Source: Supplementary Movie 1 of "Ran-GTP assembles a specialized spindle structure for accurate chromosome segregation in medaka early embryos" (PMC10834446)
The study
The authors make knock-in medaka fish (Oryzias latipes) with fluorescently tagged proteins, film chromosomes and microtubules in living embryos, and study how the mitotic spindle is built and chromosomes are separated in the large cells of the early embryo.

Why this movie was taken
It is part of the basic description of untreated embryos. A naturally fertilised egg carries RCC1-mCherry2 (magenta, a chromatin-binding protein used to mark chromosomes; it also marks polar bodies) and EGFP-α-tubulin (green, microtubules). The embryo is held with its blastodisc facing the cover glass. The egg also contains oil droplets. It is a single panel; each frame is a maximum-intensity projection of about 11-13 spinning-disc confocal planes 5 µm apart, taken with a 20× objective at 24-25 °C. Frames are 3 min apart; the printed clock runs from 0 to 198 min. Scale bar 100 µm.

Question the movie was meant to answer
How do chromosomes and microtubules behave in the fertilised egg and during early divisions, and how do the timing and orientation of divisions compare between cells and over time?

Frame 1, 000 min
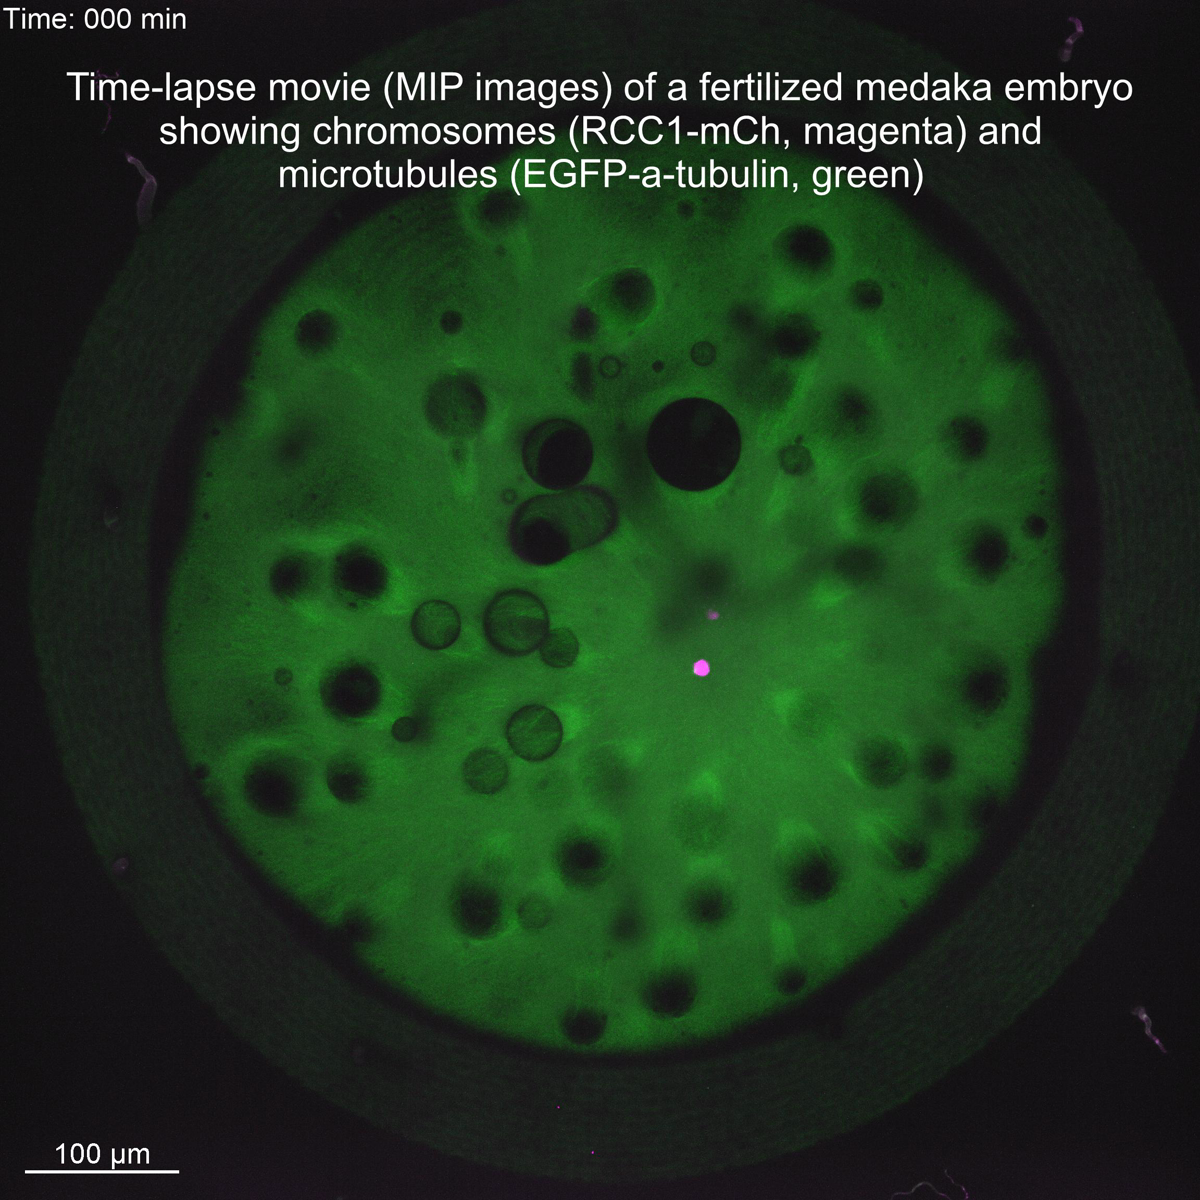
A one-cell medaka egg is preparing for cleavage, with its blastodisc (the cytoplasmic cap at the animal pole) facing the objective and the chorion forming a faint ring around it. Oil droplets exclude EGFP-α-tubulin and stand out as dark or pale spheres. In medaka generally, fertilisation triggers completion of meiosis II and polar body release, the two pronuclei meet, and cytoplasm streams to the animal pole while oil droplets move away, partly along microtubules. Cleavage then divides only the blastodisc, in rapid cycles run on maternal stores. The movie asks how a spindle only tens of micrometres long segregates chromosomes in a cell hundreds of micrometres wide, and how division timing and orientation compare between daughters.

At present the egg is undivided, with no spindle or furrow. Tubulin fills the cytoplasm with a fine fibrous network, and brighter streaks flank many droplets, probably microtubules bunched or deflected around them; whether they are moving droplets cannot be judged from one frame. RCC1-mCherry2 marks two bodies about 35 µm apart, one bright and compact (about 10 µm), one smaller and much dimmer. A small tubulin focus already sits against the bright body. In many animals the sperm centrosome is attached to the male pronucleus and builds the sperm aster (PMC7072840), so the bright body is probably the male pronucleus and the dim one the female pronucleus, lying deeper or less loaded with RCC1. A polar body is not excluded for the dim one; zygotic chromatin should enter a spindle, while a polar body should not.

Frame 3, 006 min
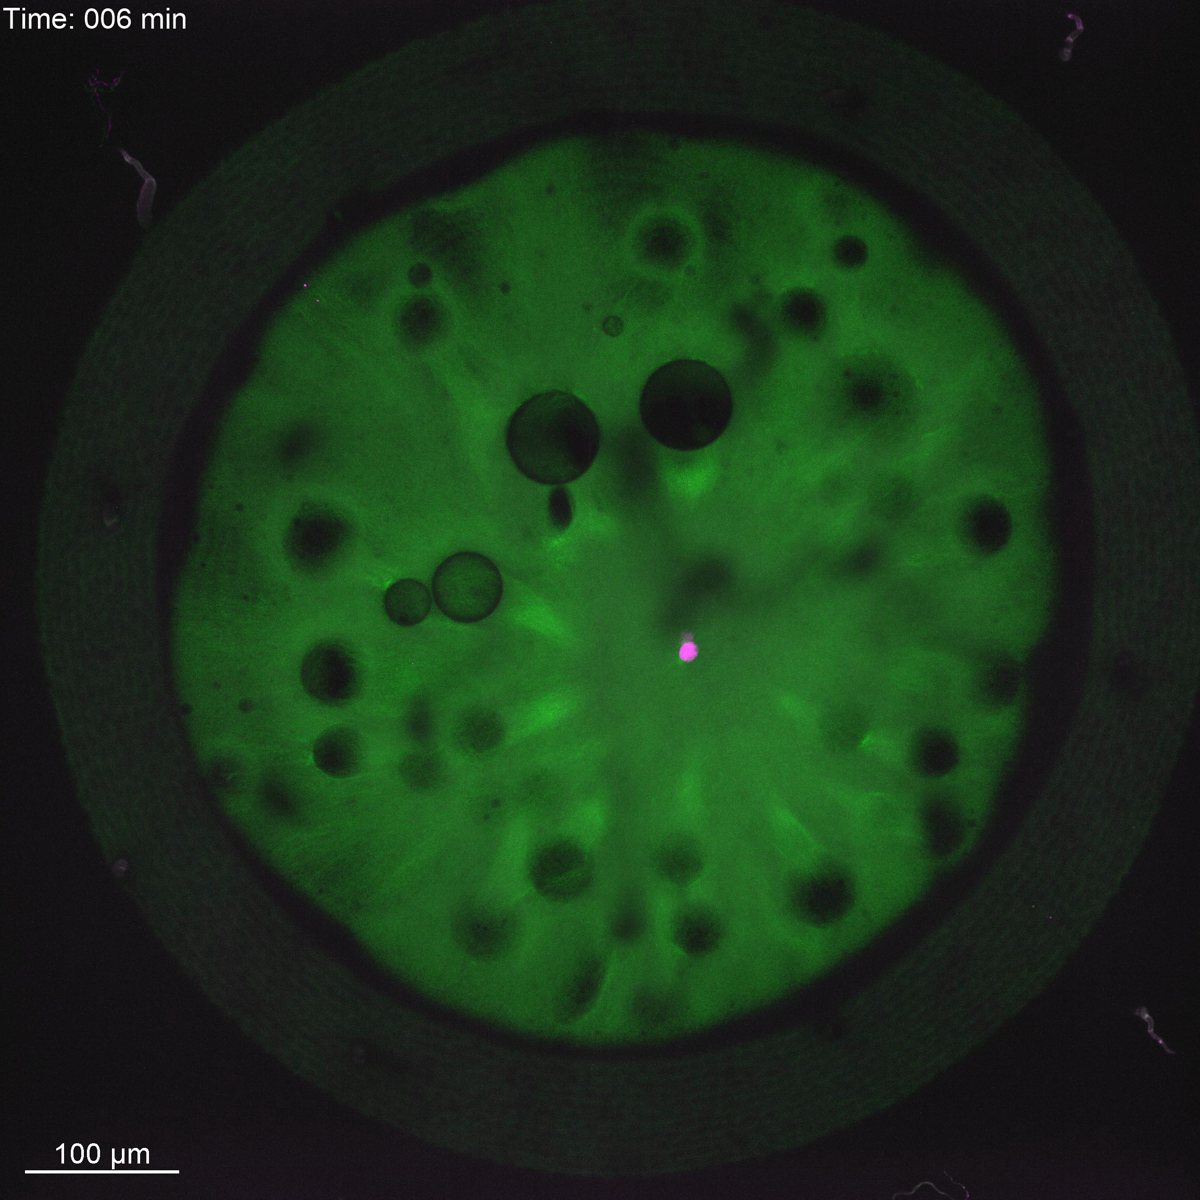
The two chromatin bodies come together while the egg clears its oil droplets outward from them, so the cytoplasm appears organised around a radial microtubule array. The RCC1-mCherry2 bodies close steadily from about 35 to 24 to 10 µm (roughly 4 µm/min) and now nearly touch in projection. The dim body does most of the moving, about 10 µm in the first 3 min against 5-6 for the bright one, toward the tubulin focus on the bright body. That is what is expected of a female pronucleus captured by a sperm aster and carried inward, presumably by dynein, as described in other eggs (PMC7072840), though a polar body overlying a moving pronucleus would look the same in projection.

EGFP-α-tubulin streaks now radiate around this site, lying mostly on the inward-facing sides of droplets. Several droplets retreat outward, some by tens of micrometres, consistent with transport along microtubules, cytoplasmic streaming or both. Droplets also become fewer; on one side of the chromatin, neighbours are replaced by a single larger droplet within 3 min, probably by fusion, while others may have left the imaged depth. No spindle or furrow has formed.

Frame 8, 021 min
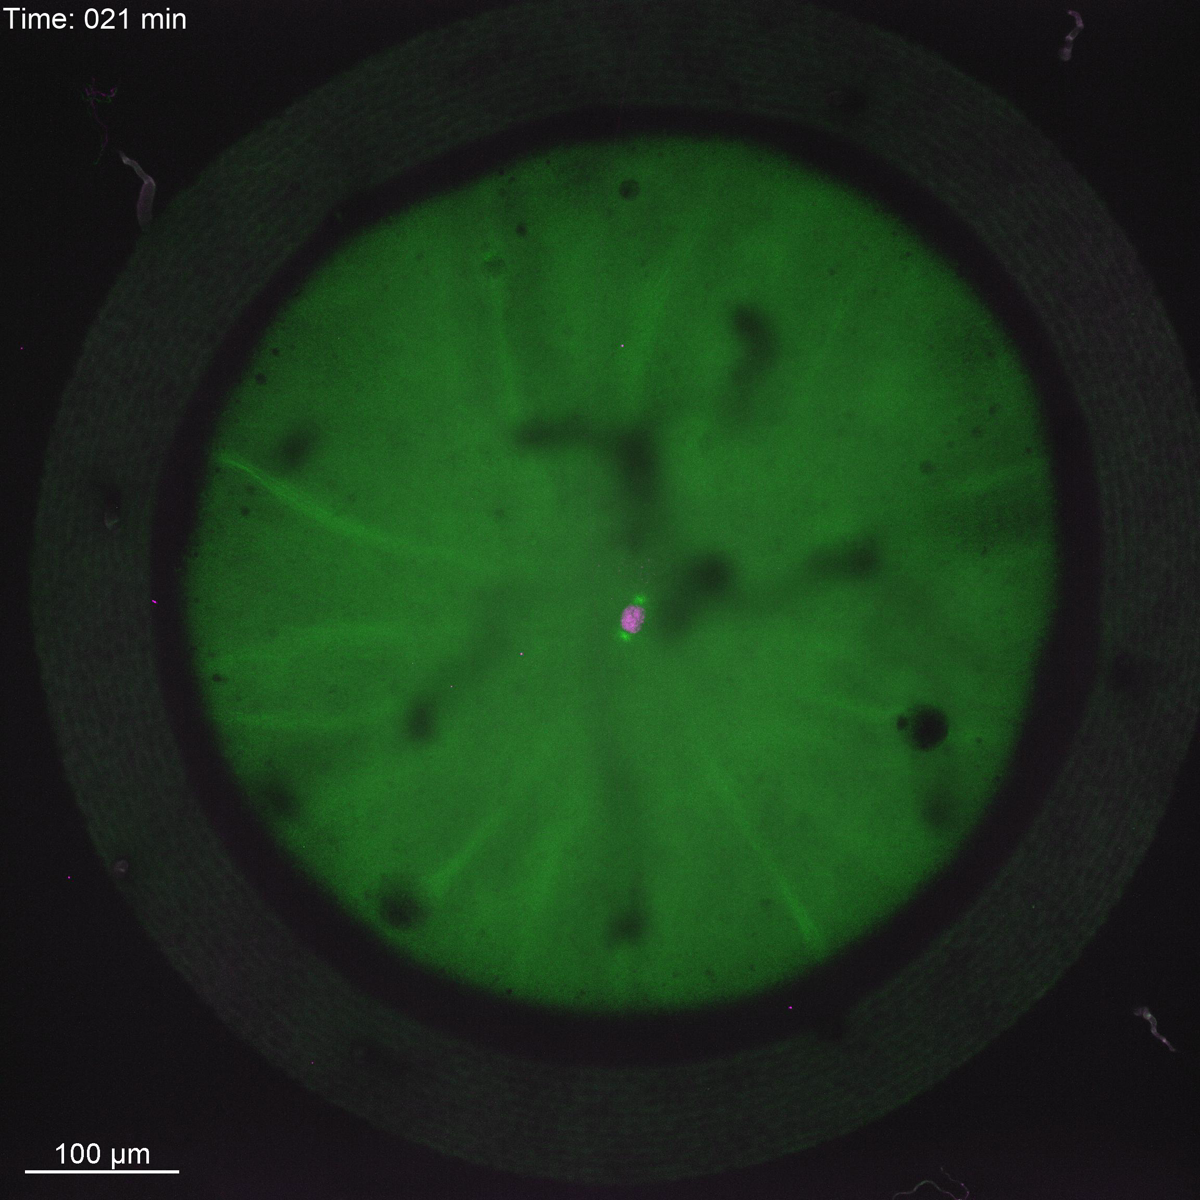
The egg prepares for its first mitosis: the zygotic chromatin swells, moves toward the blastodisc centre and carries two microtubule-organising poles that draw apart. The two RCC1-mCherry2 bodies are no longer separable from 9 min; the joint body becomes dimmer and broader (about 10 to 14-17 µm), as expected of decondensing pronuclei that have joined. It travels roughly 40 µm, probably carried by aster forces. A second, weaker EGFP-α-tubulin focus is visible opposite the first by 9 min, when they are about 18 µm apart; both brighten and reach about 26 µm now. These are probably separating centrosomes, with no spindle fibres yet resolved between them. This paired arrangement makes a polar body an unlikely identity for the bright body.

Meanwhile the animal cap clears almost all its droplets. One covers about 165 µm in 12 min (near 14 µm/min, fastest toward the rim), drawing out a tubulin tail that persists after it disappears, probably toward the vegetal side. Such tails fit transport along bundled microtubules, though outward streaming could contribute. No furrow has formed.

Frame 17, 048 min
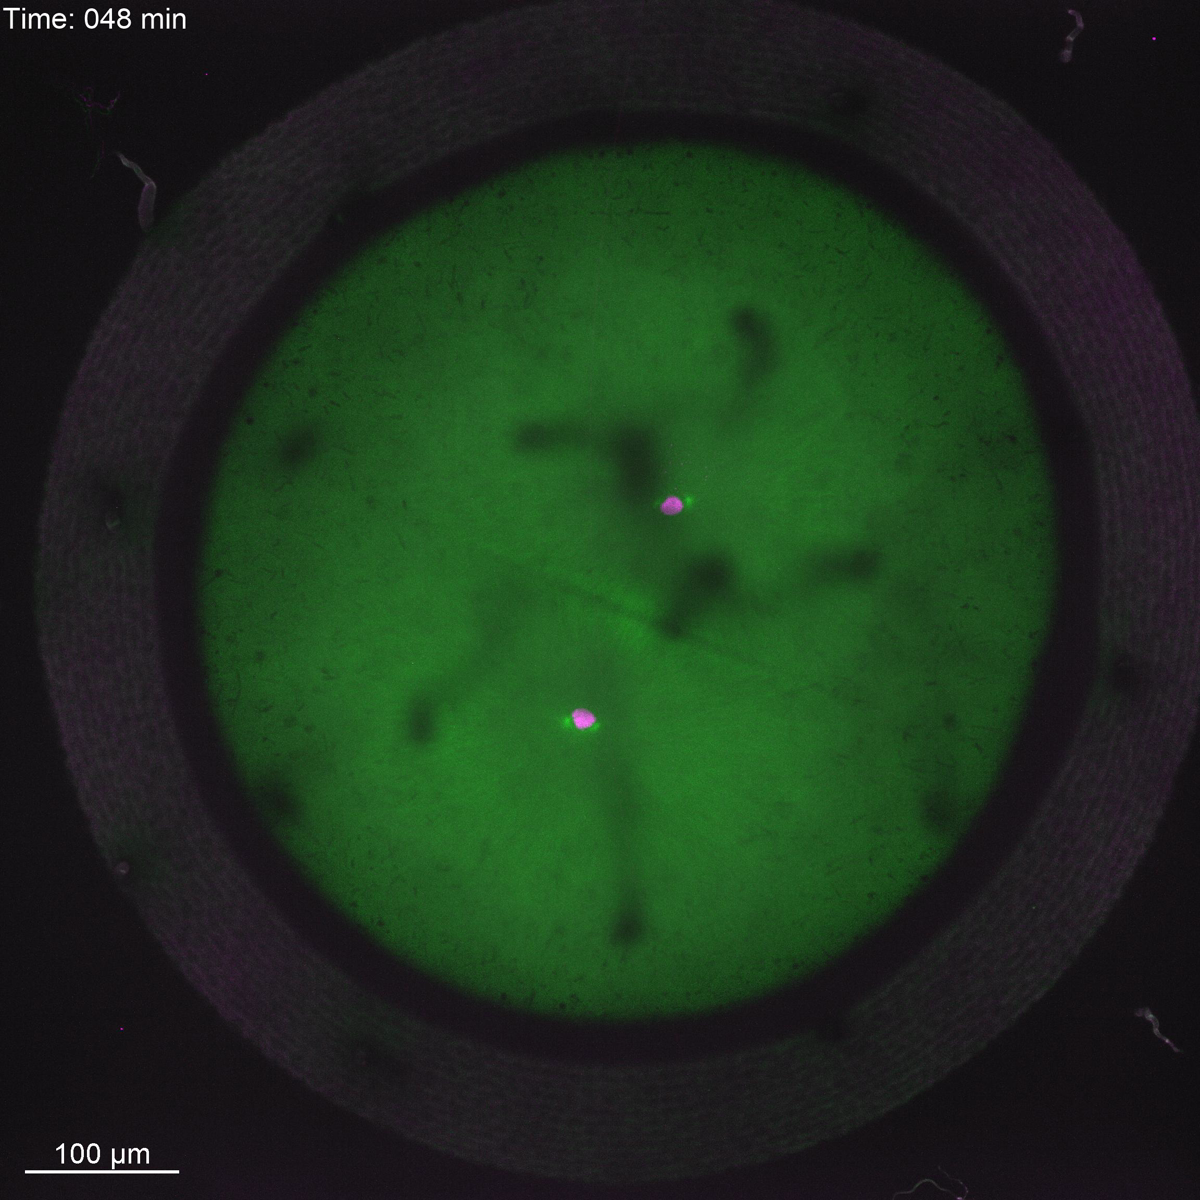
The egg completes its first mitosis and begins to cleave. As it enters mitosis, the radial EGFP-α-tubulin streaks fade, the tubulin foci move to about 36 µm apart by 24 min, and by 27 min microtubules form a spindle with RCC1-mCherry2 chromatin compacted at its middle and poles about 48 µm apart. This confirms that the chromatin body was zygotic. Before anaphase the foci move out to 59 µm at 30 min and 67 µm at 33 min, growing into asters, while the bright tapered spindle between them reaches only about 43 µm; astral forces probably draw the centrosomes off the spindle ends.

By 36 min sister chromosomes are about 18 µm apart. Their separation reaches about 42 µm at 39 min, 80 at 42, 121 at 45 and 150 now, roughly 14 µm/min at its fastest and far beyond the spindle's length. The asters enlarge and spread during this phase, so probably dynein pulling on long astral microtubules positions the daughters.

The chromatin rounds up and enlarges, as expected of re-forming nuclei. A tubulin-flanked line midway between them, perpendicular to the spindle axis, probably marks the incipient furrow. The chromosomes separated along the axis the centrosomes set by 21 min. Each nucleus now has paired tubulin foci roughly at right angles to that axis, suggesting an orthogonal second division.

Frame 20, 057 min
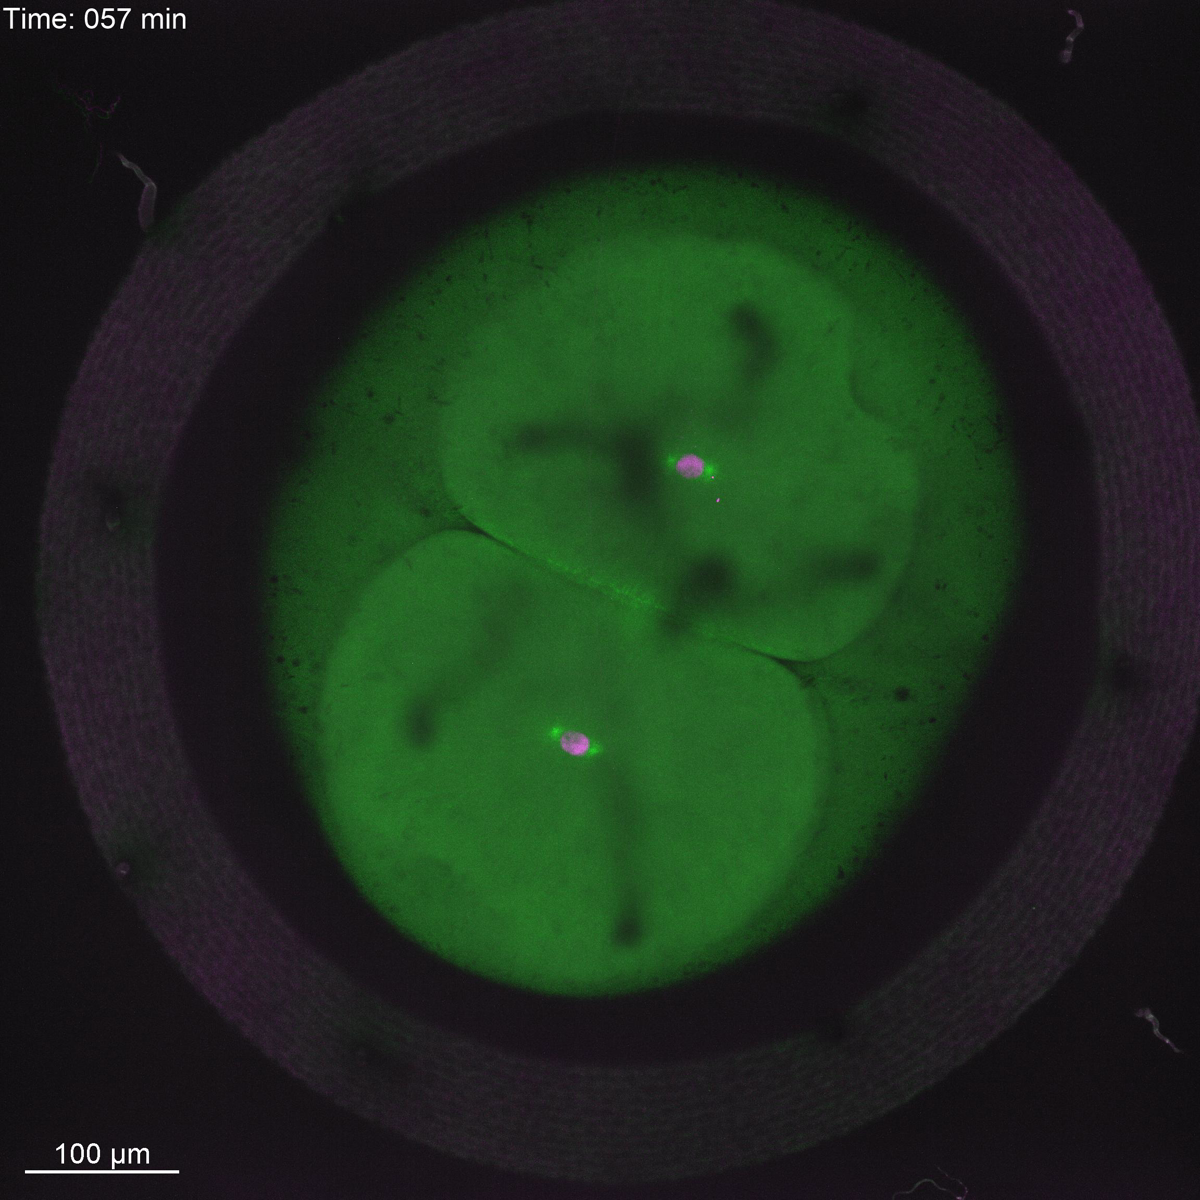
The egg completes its first visible cleavage and becomes two blastomeres, each with a nucleus already set up for the next mitosis. The furrow deepens first at the centre and lengthens outward along the line midway between the nuclei, confirming the furrow I suggested at 48 min. By 57 min the cells round up at its ends, and their margins stand out from the thinner peripheral cytoplasm. The cap also narrows, probably as cortical tension rounds it up. Whether the cells are sealed off beneath cannot be seen; in medaka, early blastomeres stay open to the yolk.

EGFP-α-tubulin fringes lie across the furrow, strongest at mid-length, resembling the zebrafish furrow microtubule array, whose microtubules run perpendicular to the cleavage plane and have been proposed to guide membrane addition (PMC2686166).

The nuclei move from about 150 to 195 µm apart, slowing to about 4 µm/min, and swell from about 12 to 14-15 µm (up to 18 µm along their long axis) while RCC1-mCherry2 dims, fitting decondensation. Both now have two tubulin foci a little under 30 µm apart, almost parallel to the furrow. This strengthens the prediction of an orthogonal, near-synchronous second division; no spindle has formed yet.

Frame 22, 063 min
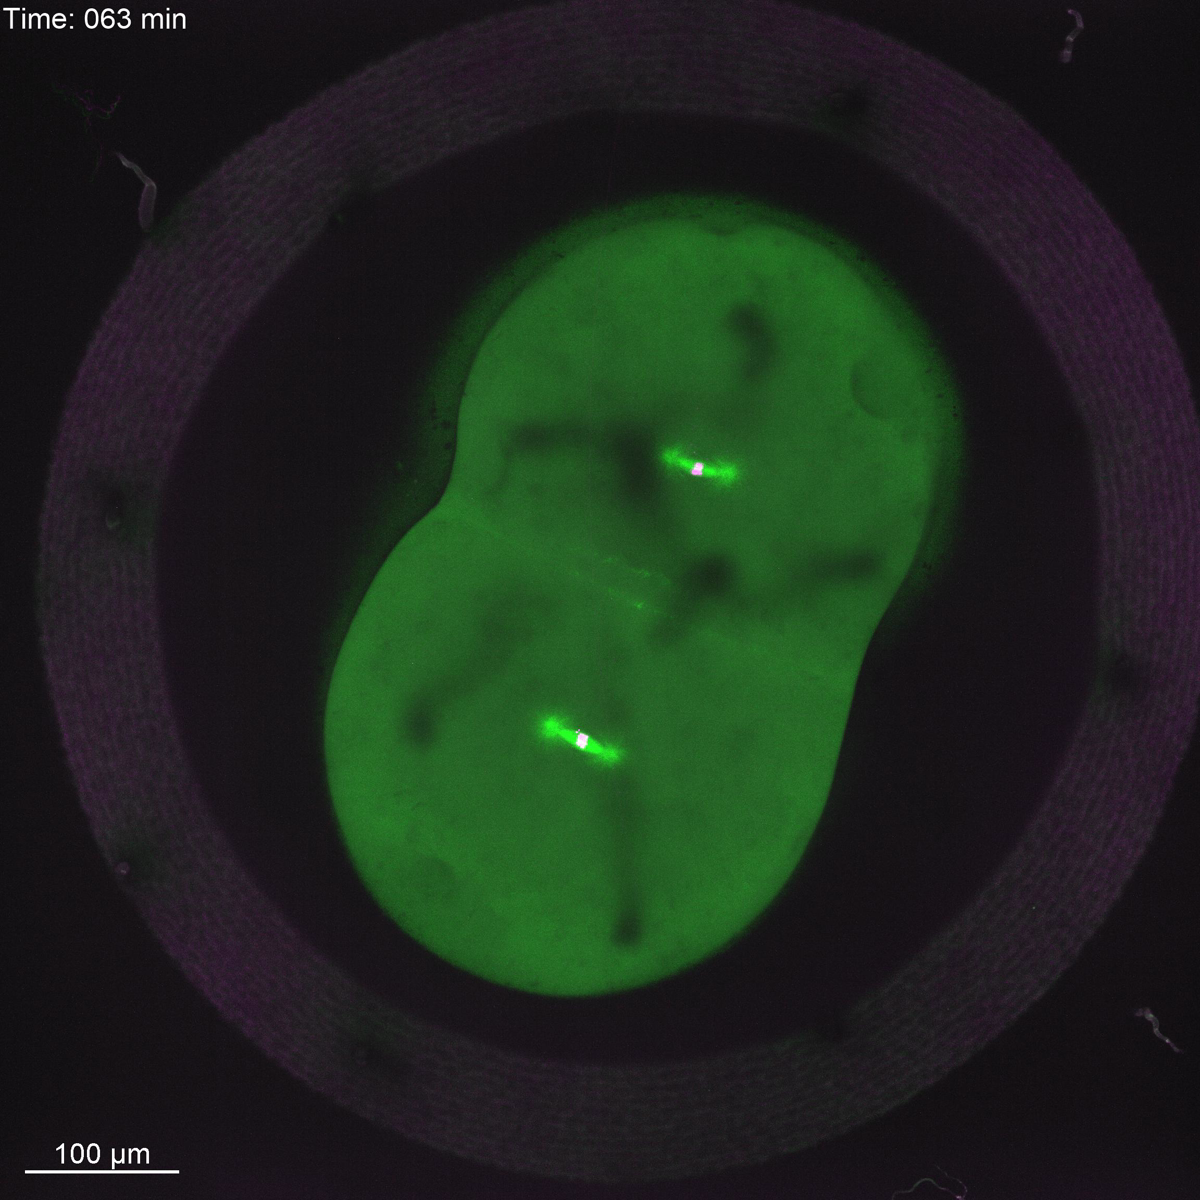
Both blastomeres enter their second mitosis together. At 60 min the RCC1-mCherry2 chromatin turns granular and shrinks as chromosomes condense, and the tubulin foci stand clear of it. By 63 min bright EGFP-α-tubulin spindles, about 40 µm between foci (the first was about 48 µm when it appeared), hold chromatin packed into a block about 8 µm across at mid-spindle. The chromatin is not yet a thin plate, so both cells look prometaphase-like and are synchronous within the 3 min sampling, as expected of sisters sharing maternal cell-cycle machinery. This comes about 36 min after the first spindle appeared.

Both spindles lie nearly parallel to the furrow, confirming the predicted orthogonal division, and the nuclei have stopped moving apart.

The cells now press together: their contact widens from roughly 240 to 300 µm in 3 min, and the notches become shallow, probably through adhesion and relaxing cortical tension. The furrow tubulin fringes fade into two faint lines, fitting disassembly of interphase arrays. The thin peripheral cytoplasm largely leaves view, perhaps drawn into the blastomeres or below the imaged depth.

